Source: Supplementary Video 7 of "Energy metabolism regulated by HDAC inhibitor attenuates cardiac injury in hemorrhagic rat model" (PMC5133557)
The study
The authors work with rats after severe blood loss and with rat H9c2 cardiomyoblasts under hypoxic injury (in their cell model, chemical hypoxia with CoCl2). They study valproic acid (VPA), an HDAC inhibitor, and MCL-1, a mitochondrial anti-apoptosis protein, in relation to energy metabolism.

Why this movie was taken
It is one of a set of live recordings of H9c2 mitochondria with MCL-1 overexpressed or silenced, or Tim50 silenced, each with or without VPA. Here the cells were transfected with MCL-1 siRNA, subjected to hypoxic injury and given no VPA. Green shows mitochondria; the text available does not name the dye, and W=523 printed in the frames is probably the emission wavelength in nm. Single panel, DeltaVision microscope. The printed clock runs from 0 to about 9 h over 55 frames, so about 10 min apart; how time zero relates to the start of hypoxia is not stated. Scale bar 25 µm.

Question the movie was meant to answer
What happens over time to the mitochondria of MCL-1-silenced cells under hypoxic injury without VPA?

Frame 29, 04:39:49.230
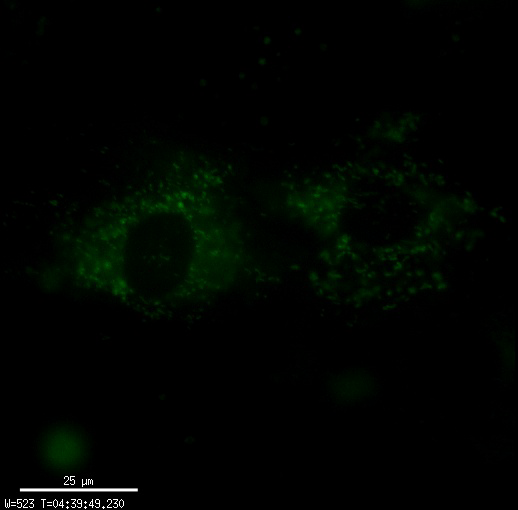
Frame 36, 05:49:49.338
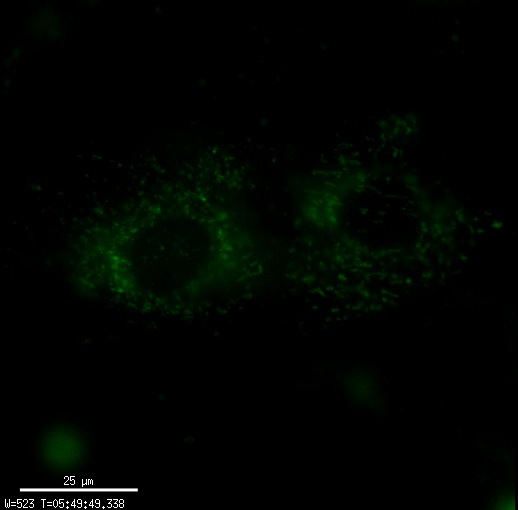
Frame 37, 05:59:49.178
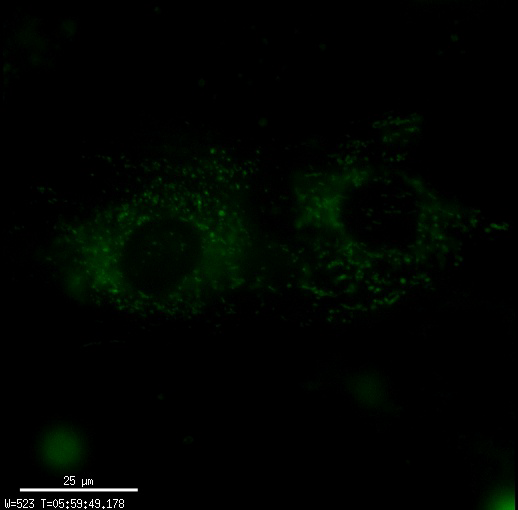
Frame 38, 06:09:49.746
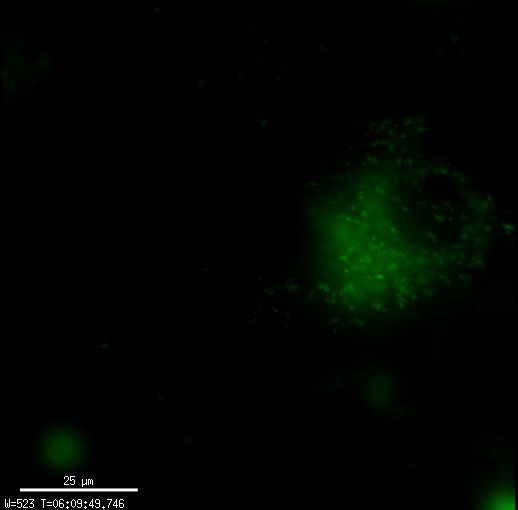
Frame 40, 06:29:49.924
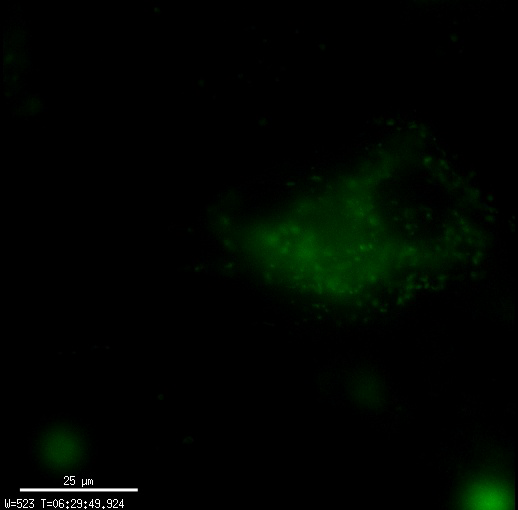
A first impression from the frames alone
A cell with discrete, labelled mitochondria loses its whole footprint in one 10-min interval and ends up on its neighbour's side. Seen: between frames 37 and 38 the cell's mitochondria, haze and nuclear outline leave together, and a thick glow appears over the neighbour-facing side of the other cell. The collapse runs toward the cell-cell contact, not toward the cell's own centre. Inference: the contact was probably the last strong anchor while substrate adhesions failed elsewhere, or the neighbour pulled. No visible loss of mitochondrial labelling comes first, so adhesion or contractility may fail before any bulk mitochondrial collapse.

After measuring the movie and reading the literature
Two injured heart-derived cells suddenly round up
In each of the two movies of injured heart-derived cells with MCL-1 silenced, one flat cell let go of the dish within ten minutes and became a blurred lump touching its neighbour, and the paper's figure appears to show these late lumps as a mitochondrial result.

What cannot be tested here comes first: no adhesion, junction, actin, caspase or membrane-potential signal and no transmitted light exist in these movies, so cause and mechanism are inferred.

The event itself is real. In Video 7 a spread cell with discrete labelled mitochondria fills the left of the field at frame 37 and is gone at frame 38. Correlation between those frames is 0.29 against a median of 0.86. The lost light (467k units) reappears against the neighbour (617k gained), centred about 46 um away. Static debris does not move. Two limits apply: total light rises by an unexplained 19%, and the neighbour's rim also blurs.

One other movie of five opened shows a comparable event. In Video 8 (MCL-1 siRNA with VPA) a spread cell empties 791 um2 between frames 34 and 35 with total light conserved. It too moves first toward its neighbour, about 12 um, but then rebounds to about 7 um net and remains a separate tethered lump. So the first-frame direction is 2 of 2, but lasting residence over a neighbour is 1 of 2. The largest patch emptied in the other four opened movies is 196 um2, although the measure misses slower rounding in Video 10. Two cells cannot establish dependence on MCL-1.

The likeliest explanation is detachment followed by recoil. De-adhering cells retract within tens of seconds and translate when bonds are asymmetric; partial adhesion loss triggers active rounding that leaves fibres; hypoxia can detach tumour cells before they die. That the neighbour contact was the last anchor is plausible, not shown. Pulling by the neighbour is less likely in Video 7, where its nuclear wall shifts about 9 um away and its far edge holds, but overlapping glow may bias that reading. Re-extension in frames 40-42 suggests the cell was not inert.

The claim that adhesion fails before mitochondria is not supported: the label had fallen to 57% in this cell against 71% in the neighbour, and MitoTracker Green FM, loaded after six hours of CoCl2, reports potential poorly (established knowledge).

The text read does not describe the event. Fig. 5d shows its aftermath: by eye, 2 of 2 MCL-1 siRNA panels match post-collapse frames. Their diffuse green is probably at least partly rounding and haze, which makes those two images weak evidence on mitochondrial integrity; the paper's other assays are not affected by this. What remains new is the setting and a transient jump toward a neighbour in two cells.

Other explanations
1. Neighbour actively pulls: 0.12. For: first-frame direction 2 of 2. Against: in Video 7 the neighbour's nuclear wall moves away and its far edge holds, though glow may bias this. Not tested by force or junction imaging.
2. The cell floated off and the neighbour itself brightened: 0.05. Against: a lump persists to the end and re-extends, and Video 8 shows the lump separately. For: the unexplained +19% light and the blurred neighbour rim. A z-stack would settle it.
3. Death-driven shrinkage: a possible trigger of the best explanation rather than its opposite; untested. Re-extension in frames 40-42 suggests the cell was not yet inert.
4. Mitotic rounding: 0.05. Against: interphase nucleus one frame earlier, 46 um translation, no division seen by the end.
5. Engulfment or fusion: 0.07. No boundary is resolvable in Video 7; the cells stay distinct in Video 8.
6. Stage or editing artefact: <0.01.

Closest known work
Nearest: PMC10165398 (opened, passages). Partial adhesion loss triggers ROCK/actomyosin-driven rounding of interphase HeLa cells that leaves retraction fibres. Same: non-mitotic rounding with strands left behind. Differs: enzyme or drug induced, not CoCl2 injury.
PMC4157833 (opened, passages): de-adhesion in tens of seconds; cites that bond asymmetry causes translation. Same: speed and a route to directional movement. Differs: fibroblasts and trypsin.
PMC2150343 (opened, passages): acute hypoxia detaches tumour cells before viability is lost. Differs: population assays, tumour lines.
PMC5988567 (opened, passages): matrix adhesions near a contact disassemble and junction tension rises, but the cells then separate, the opposite outcome.
PMC8583808 (abstract opening only): CoCl2 depolarises mitochondria and kills H9c2 cells.
Left as new: only the setting (CoCl2-injured, MCL-1 siRNA H9c2) and the transient jump toward a neighbour in 2 of 2 events.

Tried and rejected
- Stage jump, refocus, splice, saturation: rejected.
- Phase correlation of the neighbour's mitochondria: errors 0.94-0.98, uninformative. Nuclear-wall position used instead; first script failed, redone.
- "No visible label loss first": replaced by a slow decline, 57% versus 71% in the neighbour; bleaching, dye loss and focus are not separable.
- "Whole footprint": a few strands and specks stay.
- "Ends up on its neighbour" as a repeated outcome: narrowed to 1 of 2, because Video 8's cell rebounds.
- MCL-1 specificity: fast events in 2 of 2 MCL-1 siRNA movies and 0 of 4 other movies opened (also 0 in the preloaded folder), but a few cells per movie and three movies unopened; not claimed.
- Blur as proof of thickness: weakened, since the neighbour's rim blurs too.
- Searches: no report of a snap onto a neighbour surfaced; openly licensed papers only.

